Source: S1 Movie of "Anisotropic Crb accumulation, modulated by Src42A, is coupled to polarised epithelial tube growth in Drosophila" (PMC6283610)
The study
The authors use the tracheal (respiratory) system of Drosophila embryos to ask how the size and shape of tubular organs are controlled. They examine the apical polarity protein Crumbs (Crb) and the kinase Src42A in cells of the dorsal trunk, the main tracheal tube.

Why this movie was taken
To follow Crb live, alongside stainings of fixed embryos. The embryo carries CrbGFP, a viable, functional knock-in allele that is the only source of Crb, in an otherwise wild-type background. The single greyscale channel shows Crb-GFP. Lateral view of the dorsal trunk, 63x oil objective, 2x zoom; maximum projections of 20 planes 0.5 µm apart, every 3 min for about 1.5 h (33 frames in the file), from late stage 15 to mid stage 16. No clock or scale bar is seen in the frames checked. Black borders are empty image area.

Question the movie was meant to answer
Where is Crb-GFP found in dorsal trunk cells, including at junctions parallel or perpendicular to the tube axis, and do its distribution or the tube's dimensions change over time?

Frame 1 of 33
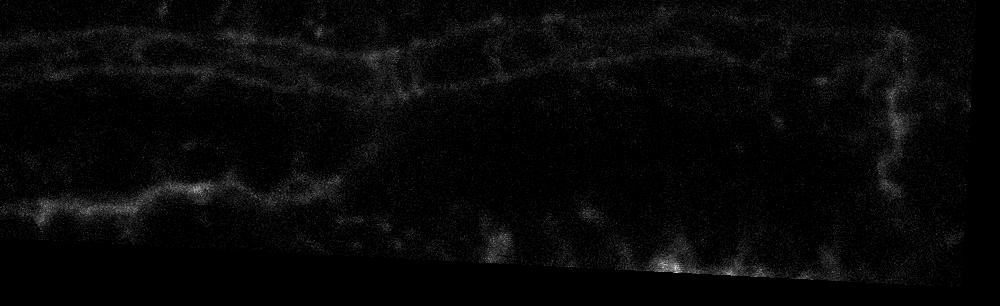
The dorsal trunk is an epithelial tube: a single layer of cells surrounds a lumen, with apical faces turned inward. Crumbs is a transmembrane protein of that apical domain. In other work it promotes apical membrane growth (PMC10564452), and by stage 16 it concentrates in the subapical region, just above the adherens junctions, with some left on the free apical surface (PMC5517075). By stage 15 the trunk segments have normally fused. Luminal secretion starts the tube's widening, while lengthening is continuous and is shaped by apical membrane, luminal matrix and Src42A (PMC10564452), so either dimension may still change here. Because Crb-GFP is the only Crb here, its signal reports the whole pool. The question is whether Crb favours junctions running along the axis or around it, and whether this shifts as the tube grows.

At the start, the trunk is already a continuous, open tube. Crb-GFP lines both sides of the lumen, partly because apical membrane there is seen edge-on, and fainter lines between them outline some apical cell borders, both lengthwise and crosswise. Closely spaced crosswise lines mark one level, probably a fusion site or the junction with the faint branch descending there. Crb also marks thinner, winding tubes, probably other tracheal branches. The weak, noisy signal leaves many trunk borders unresolved, so no orientation bias can be judged yet.

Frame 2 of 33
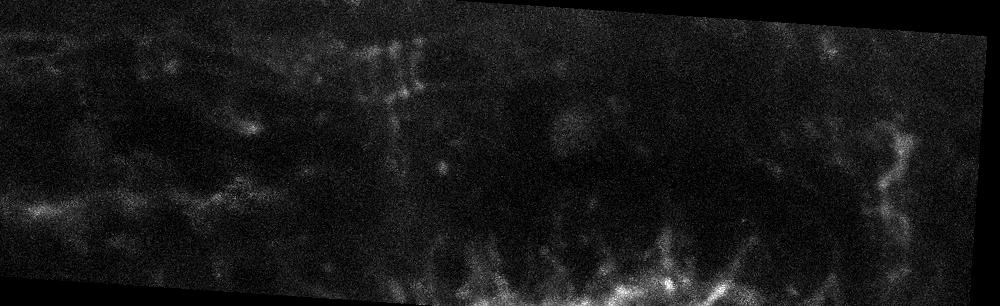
The trunk did not lose its Crb in this interval. A change this abrupt within one 3-minute step most likely means the embryo moved or the imaged depth shifted, carrying much of the tube out of the stack. The Crb-GFP lines along both sides of the lumen have mostly faded and the background has risen, while Crb-positive structures ventrally, only just in view before, have become a bright fringe. The winding branches stay near their earlier places, one shorter and blurrier, the other still sharp, so the loss is not shared by all Crb. Disassembly of an intact epithelium would hardly be so sudden.

What remains is informative. At the level noted earlier, a few close crosswise Crb lines now stand out, with brighter spots where they meet the sides of the tube. These are probably circumferential junctions of the narrow, ring-shaped fusion cells; in other work, fusion cells are recognised in the trunk by their distinct apical shape and paired junctions (PMC4764556, PMC10597583). A faint strand still descends beneath them. Because lengthwise borders are largely out of view, this crosswise prominence is not evidence of a Crb orientation bias, and tube size cannot be compared.

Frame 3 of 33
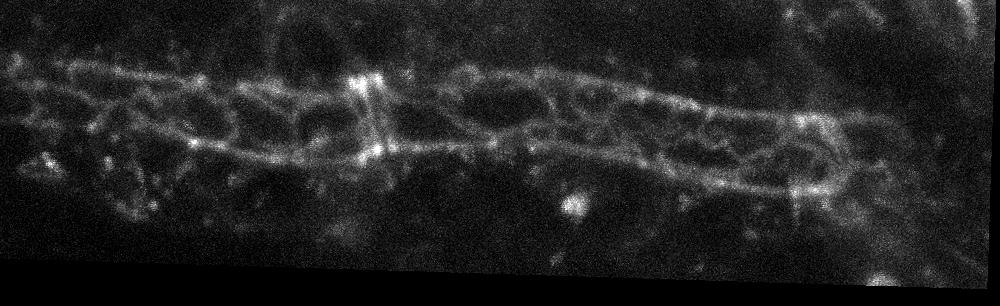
The trunk epithelium is intact, and its Crb is back at the cell borders within one 3-minute step. This supports the earlier reading that the tube had left the imaged depth; rebuilding a whole tube's junctions this fast is implausible.

The trunk cells now show most of their Crb at the edges of their apical faces, as a mesh of rounded to elongated polygons with darker centres. This fits the subapical region known from other work, with less Crb across the free apical surface (PMC5517075). Both lengthwise and crosswise borders carry Crb, as do many oblique ones. The tube's sides look strongest, but wall seen edge-on adds signal there, so they do not prove a lengthwise bias.

The close crosswise lines, brightest where they meet the sides, strengthen the case for fusion-cell rings. A similar crosswise band far along the trunk is probably the next fusion site. The tube at the first ring measures about half again as wide as in both earlier views. No tube widens that much in 3 minutes, so those views probably cut it away from its widest level, and growth cannot be judged across the depth change.

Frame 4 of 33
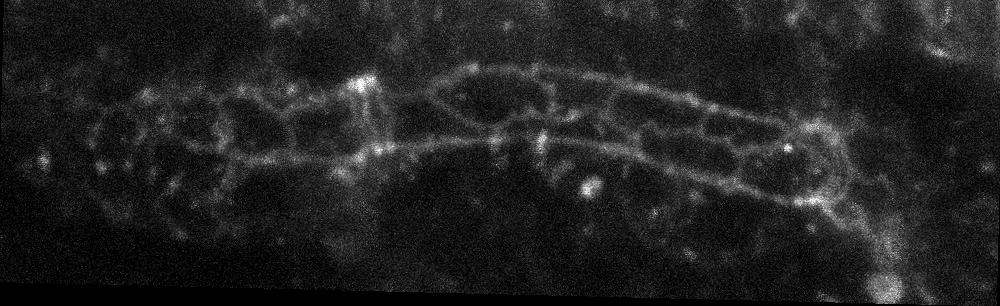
The trunk's apical cell borders keep their Crb, and over its middle and far stretches they now resolve into a cleaner mesh. Several cells there have apical faces longer along the tube than around it, bounded by Crb-positive lengthwise, crosswise and oblique borders. Elongated cells have more lengthwise border, so a Crb bias would have to show as stronger signal per length of junction; among borders facing us, none is obvious.

At the opposite end, the network has broken into faint outlines and dots while the rest sharpened. This most likely means the trunk tilted or shifted in depth, not that those cells dismantled their junctions. The stronger arch of the tube and the apparent change in cell shapes probably share that cause, so neither shows growth.

The far crosswise band now appears as curved, nested lines, consistent with a ring viewed obliquely. A Crb-positive strand descends beside it, so a branch opening remains an alternative to a fusion site.

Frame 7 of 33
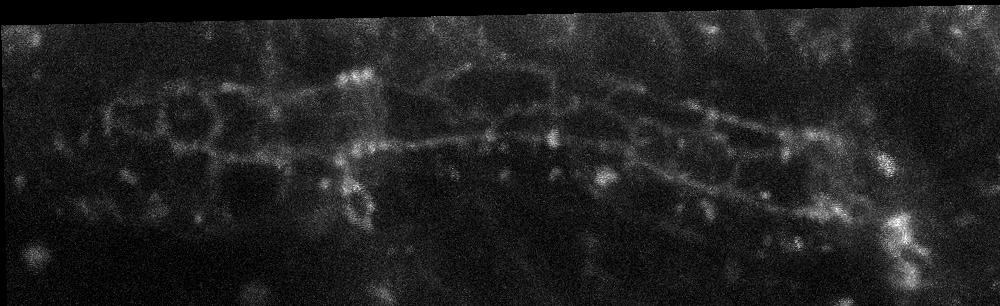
The trunk keeps its Crb pattern over these nine minutes, with no sign of lasting remodelling. Cells toward the two ends of the tube gain and lose outlines between time points, and the mesh dims in places, which fits continuing depth drift better than junction turnover.

The far crosswise band is now better explained as a fusion site. Midway through the interval, the tube's sides continued past it while several close crosswise lines crossed it, so the nested curve seen earlier was not the tube's end. A nearby branch is still possible. At the first site, Crb forms a short row of spots on the dorsal side, matched ventrally. This fits circumferential borders of paired ring-shaped fusion cells seen edge-on.

Beneath that site, a small Crb-lined loop came into view, probably part of a branch. Spacing between the two fusion sites is essentially unchanged, so no trunk elongation is detectable yet.

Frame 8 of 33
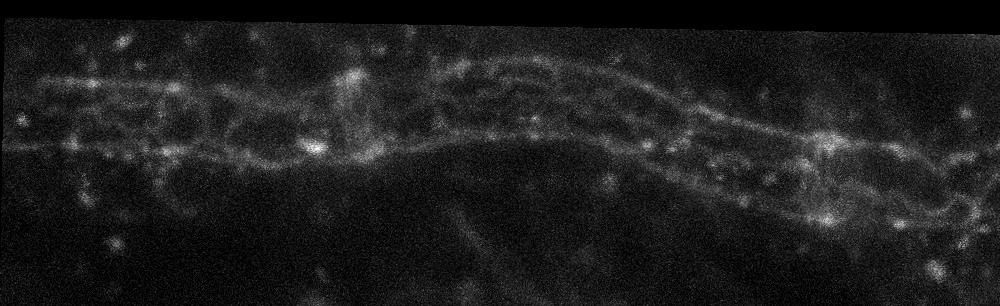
The trunk's second fusion site is now better established. Both Crb-lined sides of the lumen continue well past it, bounding a further stretch of tube that was missing from view three minutes ago. The opposite end also now runs on instead of tapering. Cells could not build this much epithelium in one interval, so a different depth of an existing tube has probably come into the stack. The Crb-rich branch pieces beneath both fusion sites left view in the same step, which fits that shift rather than loss of Crb.

At both fusion sites, Crb still forms a crosswise band with strong signal where it meets the sides. Their spacing and the tube's width there are nearly unchanged, so no growth is detectable. Between them, the mesh is faint and partly dotted. Dots could be cell vertices, fragmented junction signal or Crb in vesicles, and these data cannot separate them. Wavy lines beyond the second site are probably cell borders or a branch opening. The stronger sides may simply be edge-on membrane, not a lengthwise bias.

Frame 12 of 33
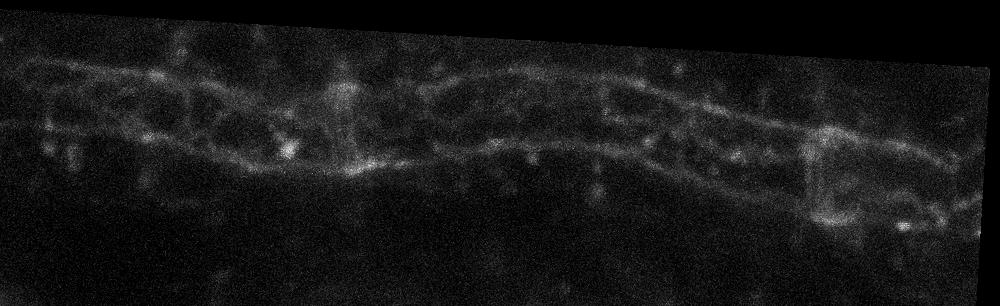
The trunk epithelium keeps its shape and its Crb layout over these 12 minutes. Both fusion sites stay Crb-rich throughout, and the far one now resolves into fine parallel lines running around the tube, joined to strong signal on both sides. This strengthens the reading of closely spaced circumferential junctions of ring-shaped fusion cells.

Between the sites, much of the dotted Crb seen earlier has given way to fainter but more continuous outlines of large apical faces, some longer along the tube. At least some of those dots were therefore probably vertices or incompletely imaged junctions, although a few puncta remain and could be vesicular. Lengthwise, crosswise and oblique borders all carry Crb, with no clear bias outside the fusion rings.

A compact Crb spot beside the first ring keeps its place at first, then dims and lies clearly farther from the ring over the last two time points. It could be a mobile Crb-rich structure or two different spots; its identity is unknown. Spacing between the rings varies by only a few percent from one time point to the next. Tube width is about 2% above that at 21 min, too little to call growth.

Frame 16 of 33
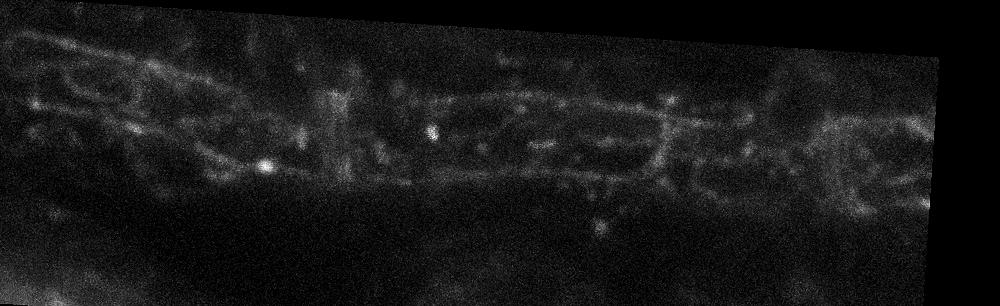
The trunk stays intact while its course between the fusion sites straightens from an arch to a nearly level tube. The distance between the two Crb rings rises unevenly by about 5%. Straightening, tilt and the far ring's loss of sharpness could explain much of this, so it is at most a hint of elongation. Tube width rises by only about 2%, too little to judge alone.

Between the rings, a crosswise border sharpens over the last few time points into a continuous Crb line meeting the tube's sides, ending elongated apical faces. Lengthwise borders there are partly broken into dashes, but the dashes are about as strong as the crosswise line. This is not evidence of selective crosswise Crb, and the clarity coincides with outlines fading just before the far ring, so a better imaged depth is the simpler cause.

Near the first ring, two compact Crb spots are present for two time points, one of them reaching the ventral side; that one then stays, bright, for the last two. Another punctum appears beyond the ring. Vesicles or other mobile Crb-rich structures are possible, but identities cannot be followed at this interval.

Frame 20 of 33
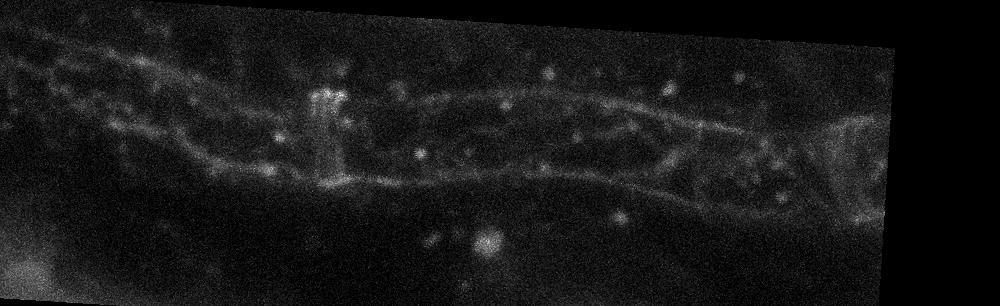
The trunk holds its tubular form, and its Crb-lined sides become more continuous between the fusion sites, but the tube now takes a gentle wave, dipping toward the far ring. The earlier straightening therefore did not last. The wave could reflect slight lengthening between fixed points, or tissue movement and tilt. Ring spacing rises unevenly by about another 2–4%, near the uncertainty set by the broad far ring, so axial growth remains only a hint. Tube width rises by about 4% as well, so the tube may be slowly enlarging in both dimensions.

The sharp crosswise border before the far ring gave way within one time point to a blurred oblique strand, supporting a change in imaged depth over selective crosswise Crb enrichment. At the first fusion site, Crb again resolves into several parallel circumferential lines ending in three dorsal spots. Two ring-shaped fusion cells would give three such junctions, one between them and one on each outer side, so the count fits.

Crb puncta remain within the trunk outline, with a cluster near the far ring, but are not clearly more numerous. One beyond the first ring keeps nearly the same distance from it for the last three time points, so it is probably tied to a cell border rather than drifting freely. Others lie outside the trunk, and the large ventral one appears only now, so not all belong to trunk cells. The bright ventral spot by the first ring has dimmed.

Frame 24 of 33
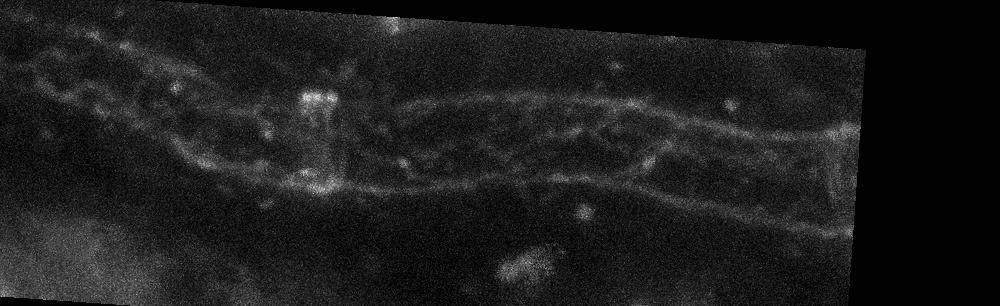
The trunk widens while keeping its Crb pattern: between the rings the tube is about 5% wider than 12 minutes ago and about 12% wider than at 33 min. The rise is gradual, and both walls stay sharp, so this is probably real enlargement rather than a jump in imaged depth. Lengthening is less certain. The near edges of the two fusion rings separate by only 2–3% more, and the far ring is now a narrow crosswise band partly at the edge of the imaged area. The gentle wave persists at every time point.

At the first fusion site, Crb ends dorsally in three distinct spots above parallel circumferential lines, while its ventral spot brightens and fades. Between the rings, crossing borders are clearer, perhaps because projection overlays near and far tube walls. The oblique strand keeps its distance from the first ring, so it is probably a stable cell border.

Crb puncta within the trunk fluctuate in number, and the one beyond the first ring persists at nearly the same distance from it. Ventral bodies outside it move or change shape every 3 minutes, suggesting motile cells or autofluorescent material, not trunk Crb.

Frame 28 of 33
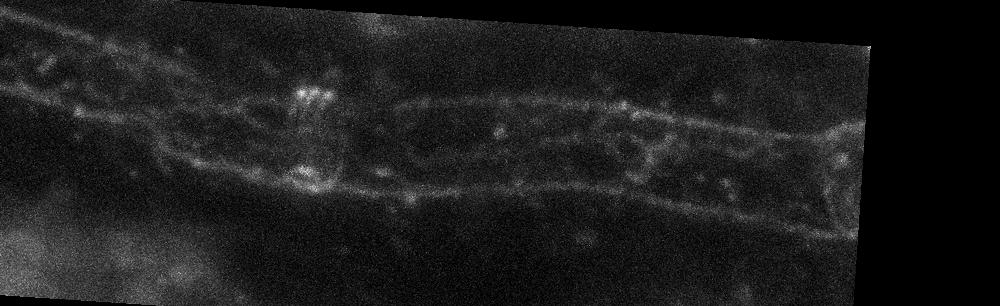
The trunk goes on widening, by about another 5% over these 12 minutes, with Crb kept at apical borders and fusion rings. Ring spacing does not follow: the near edges stay within about 2% of their earlier separation, so the enlargement visible here is around the tube rather than along it. The first ring keeps its dorsal spots and parallel circumferential lines. The far ring turns from a narrow band into curved lines, as expected if it is now seen more obliquely, which limits the length estimate.

Between the rings, Crb now faintly outlines a long, round-ended apical face. The oblique border toward the far ring becomes an angular junction with lengthwise and crosswise parts, both Crb-positive. Local junction rearrangement is possible, but the far ring's changing view makes tilt at least as likely. On the opposite side of the first ring, the scalloped borders give way to smoother sides in the last step, too abruptly for tissue remodelling.

The punctum beyond the first ring draws out into a short crosswise streak at one time point, which suggests that it was part of a cell border. Another punctum between the rings stays close to one place for the last three time points; it could be a vesicle or a small junctional accumulation. The large ventral body breaks into smaller pieces and fades from view, supporting its separation from the trunk.

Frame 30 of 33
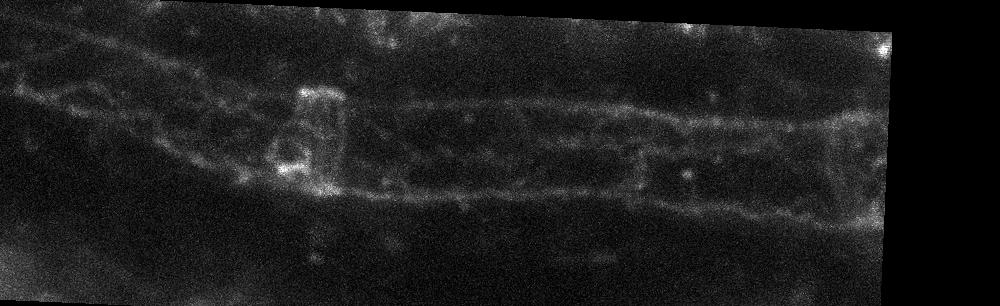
The fusion cells at the first site keep a dense belt of Crb around the tube, and it now reads as a complete band. Crosswise lines span the lumen, and the separate dorsal spots merge into a bar within one 3-minute step, probably because the ring is viewed at a new angle. Just beside it, ventrally, Crb outlines a small loop with a bright base. This could be the mouth of a side branch or a small apical face, so the bright ventral signal at this ring may have been part of this loop rather than a vesicle.

Toward the far ring, the angular junction becomes a short crosswise border meeting a lengthwise one. Rearrangement is possible, but new Crb-positive material dorsally appears at the same time, favouring a shifted view. Both orientations carry Crb, without clear bias.

The punctum between the rings blurs and fades, while another brightens nearer the far ring; they cannot be linked. Ring spacing stays within about 2%, whereas the tube widens by a further 3% or so and is now about a fifth wider than at 33 min. Slow circumferential growth is therefore probable, and new axial growth is not detectable.

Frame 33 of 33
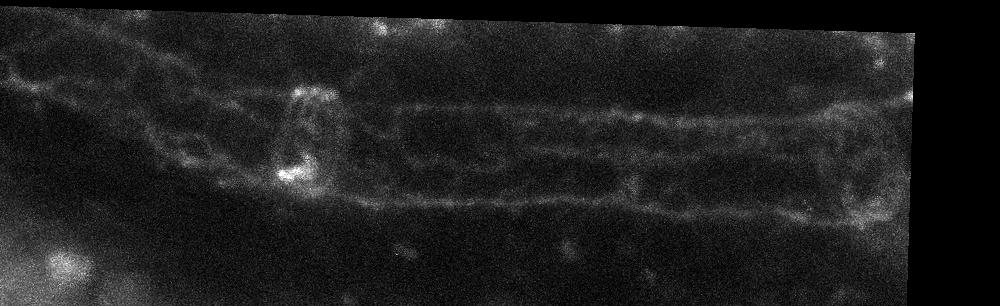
The trunk cells between the fusion sites show a long lengthwise Crb border that now runs nearly unbroken, but this is not clear axial enrichment. Its pieces have joined without becoming stronger, and for the same length the short crosswise border toward the far ring, though shrinking to a small junction, carries at least as much Crb. Only the crosswise end of the large apical face beside the first ring is fainter, and it probably curves away from view. Crb is therefore on both orientations, with too few borders to settle a bias.

Fusion rings keep strong crosswise Crb. The first ring's dorsal bar separates into spots again, so the merging was a matter of viewing angle; its ventral loop closes into a bright patch, probably also through tilt. The far ring briefly opens into a rounded outline, then blurs.

The bright punctum near the far ring appears as two, then fades, compatible with mobile vesicles. The tube widens by about another 3%, to roughly a quarter above its width at 33 min. The near edges of the rings separate by up to about 3%, but the far ring's changing view makes that uncertain, so continued widening is supported by mid stage 16 and late elongation is not.

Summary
The dorsal trunk is an epithelial tube whose cells face a shared lumen with their apical membranes. Crumbs (Crb) lies in that domain and, in other work, promotes its growth (PMC10564452). The trunk is already continuous at the start and stays intact throughout. Disappearances at 3 min and similar abrupt changes most likely reflect movement out of the imaged depth. Crb stays mainly at apical cell borders, with weaker signal across the faces. Two Crb-rich crosswise bands, probably fusion-cell rings, persist (clear at 33 and 69 min). The tube arches, straightens by about 45 min, waves from about 57 min, and is nearly level again between the rings by 96 min.

The trunk widens gradually. Its width between the rings rises by about 25% from 33 to 96 min, and by about a third from 6 min. The near edges of the rings move apart by roughly 10–15% up to about 69 min, partly through straightening, then stay within a few percent while widening continues.

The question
The movie answers it partly. Crb is clearly at apical borders of trunk cells, on lengthwise, crosswise and oblique junctions (frames 4, 12 and 24), and strongly around the fusion rings. A lasting redistribution is not demonstrated. In frame 33 a long lengthwise border between the rings is nearly continuous, but a short crosswise border is at least as strong for its length, so the movie alone shows no clear axial enrichment. The tube's bright sides cannot support one, because membrane there is seen edge-on.

The tube's dimensions do change. Widening is smooth and seen along the whole stretch between the rings, and the image grain stays constant, which argues against rescaling. It is probably real growth, although rolling or flattening of the embryo cannot be excluded. Elongation is weaker evidence: the far ring becomes oblique and partly leaves the imaged area, and a border between the rings, probably the same one from 45 to 96 min, keeps nearly the same distance from the first ring. Preferential elongation is not shown.

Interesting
1. Crb stays dense at the presumed fusion rings, usually with three dorsal spots above parallel circumferential lines (frames 24 and 28), as two ring-shaped cells with three shared borders would give. Another CrbGFP embryo of the study (S3 Movie) has a similar dense band beside a side branch. Closely packed junctions could raise the signal, or Crb could locally stabilise the ring. I am confident of the pattern, less of the cell identity. Co-label fusion cells and E-cadherin, then deplete Crb only there.

2. The tube widens by over 10% after 69 min while ring spacing barely changes. Cells might enlarge around the tube first, or tilt might hide lengthening. Confidence in widening is fairly high, in its dominance over lengthening low. Track membrane-labelled cells in three dimensions, with and without Src42A.

3. Crb puncta appear and fade within the trunk outline, including near the far ring, but one beyond the first ring keeps its place from about 51 to 69 min and then draws into a short border. Some puncta are therefore probably junctional; others could be trafficking vesicles, which in fixed embryos carry Crb at stages 13–14 and become less frequent by stage 16 (PMC5517075). Confidence in vesicles is low. Image every few seconds with Rab5, Rab11 and retromer markers, and use photobleaching to measure Crb exchange at each junction orientation.

